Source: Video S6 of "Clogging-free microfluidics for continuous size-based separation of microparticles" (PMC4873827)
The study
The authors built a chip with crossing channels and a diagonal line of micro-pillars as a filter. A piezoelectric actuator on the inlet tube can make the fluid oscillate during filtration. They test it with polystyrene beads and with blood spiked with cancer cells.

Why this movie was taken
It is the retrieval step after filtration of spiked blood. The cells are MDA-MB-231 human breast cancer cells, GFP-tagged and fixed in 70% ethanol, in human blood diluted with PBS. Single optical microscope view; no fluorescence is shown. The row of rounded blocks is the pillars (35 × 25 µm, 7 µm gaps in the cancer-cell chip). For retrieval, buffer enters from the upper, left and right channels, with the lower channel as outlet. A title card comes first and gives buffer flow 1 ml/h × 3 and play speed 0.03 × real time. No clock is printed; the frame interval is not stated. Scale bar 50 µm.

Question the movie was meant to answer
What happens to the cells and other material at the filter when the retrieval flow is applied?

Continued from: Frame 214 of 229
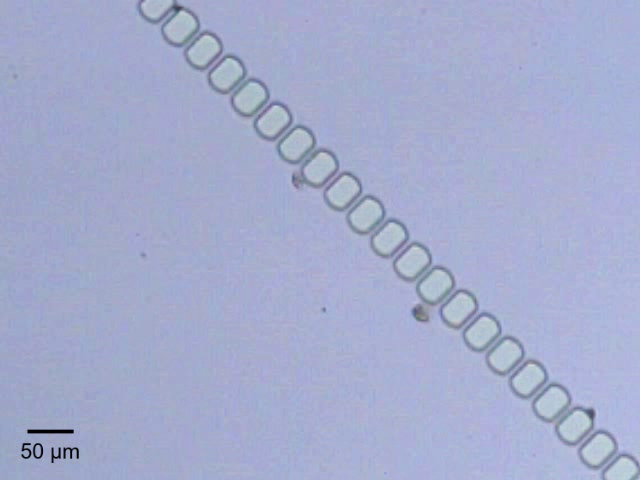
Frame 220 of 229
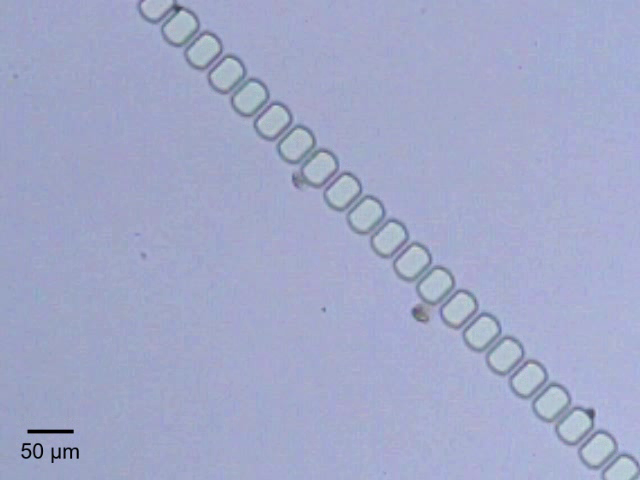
The residue on the filter does not visibly change: both holdouts keep their position and posture, the two small bodies on the opposite face stay put, and no cell detaches or passes through. Without moving material to show flow, this stillness does not further test how strongly they are attached.

Their positions do qualify my earlier reading of firm bonding. Both holdouts sit at pillar corners beside gap exits, so buffer crossing the filter should pull on them, but fluid slows toward any solid surface. A body lying against a pillar, floor or ceiling would feel less drag than the outer cells of the original clusters did. Modest stickiness in a slow layer could therefore be enough, and unusually strong bonding is not required. The lower holdout still joins its pillar through paler material, perhaps coagulated protein or debris, which would add an anchor. Neither can be identified as a cancer cell without its GFP signal.

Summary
The pillar filter holds back cells too large or stiff for its 7 µm gaps, and reversed buffer drag lifts them off. These ethanol-fixed cells cannot move by themselves. By frame 91 a loaded bed is visible on one face, up to about three cell widths deep. Its long stillness is mostly a few images repeated until about frame 134; fresh frames from then to 142 still show no movement, probably because effective flow had not arrived. Between frames 142 and 145 the bed breaks up, with many stacked outer cells among the first to go, and by frame 147 most of it is streaming toward the lower outlet at rising speed. By frame 152 the loaded face is almost bare. That takes about 10–12 ms if playback is 25–30 frames per second, though repeated images make timings approximate. A fast, faint streak crosses from the left channel around frames 158–160. Around frames 167–175 both holdouts tip away from the outlet and return, while a clump enters at the filter's lower end and leaves, which fits a brief backflow. A slower straggler crosses at frames 187–193. From then to frame 220 the residue stays unchanged: two holdouts on the loaded face and two small bodies opposite.

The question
When retrieval flow takes hold, nearly all retained material detaches within a few frames and is carried toward the lower outlet. Frames 142–152 show this best, and comparing frames 91 and 195 shows the result: a crowded face reduced to two obvious holdouts. The movie answers clearly that capture is physically reversible in this stretch of filter. It answers only partly what was retrieved. The authors call the two holdouts cancer cells, but no GFP is shown, and large white cells, aggregates and cancer cells overlap in size. The movie also does not show collection at the outlet, count cells or cover the rest of the filter. The fixed cells cannot tell us about viability or how living cells would release.

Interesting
First, nearly all the gaps look open both before and after release, so the cells probably stopped at the entrances. Ethanol stiffening may explain this easy release; in other work, living MDA-MB-231 cells about 18 µm across squeezed into 8–12 µm channels within about 6–15 ms [PMC10786721], so living cells could wedge here, or escape. I am moderately sure of the shallow seating and unsure of the cause. Comparing live and fixed cells at matched pressure would test it.

Second, stacked cells separate almost at once while two surface-bound bodies persist, and both tip and return around frames 167–175, as if on flexible tethers. The lower one was an outer neighbour of a cell at a gap mouth, and it outlasted that cell, so being close to a gap did not decide which stayed. The authors suspect fibrin, activated because over five hours passed before filtration ended; MDA-MB-231 cells can promote clotting through tissue factor [PMC3394220], though fixed cells may not. Slower flow near walls could also protect the holdouts. My confidence is low to moderate. Fibrin staining, a fibrin-digesting rinse, and stepped flow with tracer beads would separate bonding from shelter.

Third, the bed mixes dense and paler bodies, perhaps cancer cells with white cells, red cells or damaged cells. I am fairly sure it looks mixed, but not of the identities. GFP imaging with CD45, a red-cell marker and a DNA stain would show which types are retained, released or left behind.

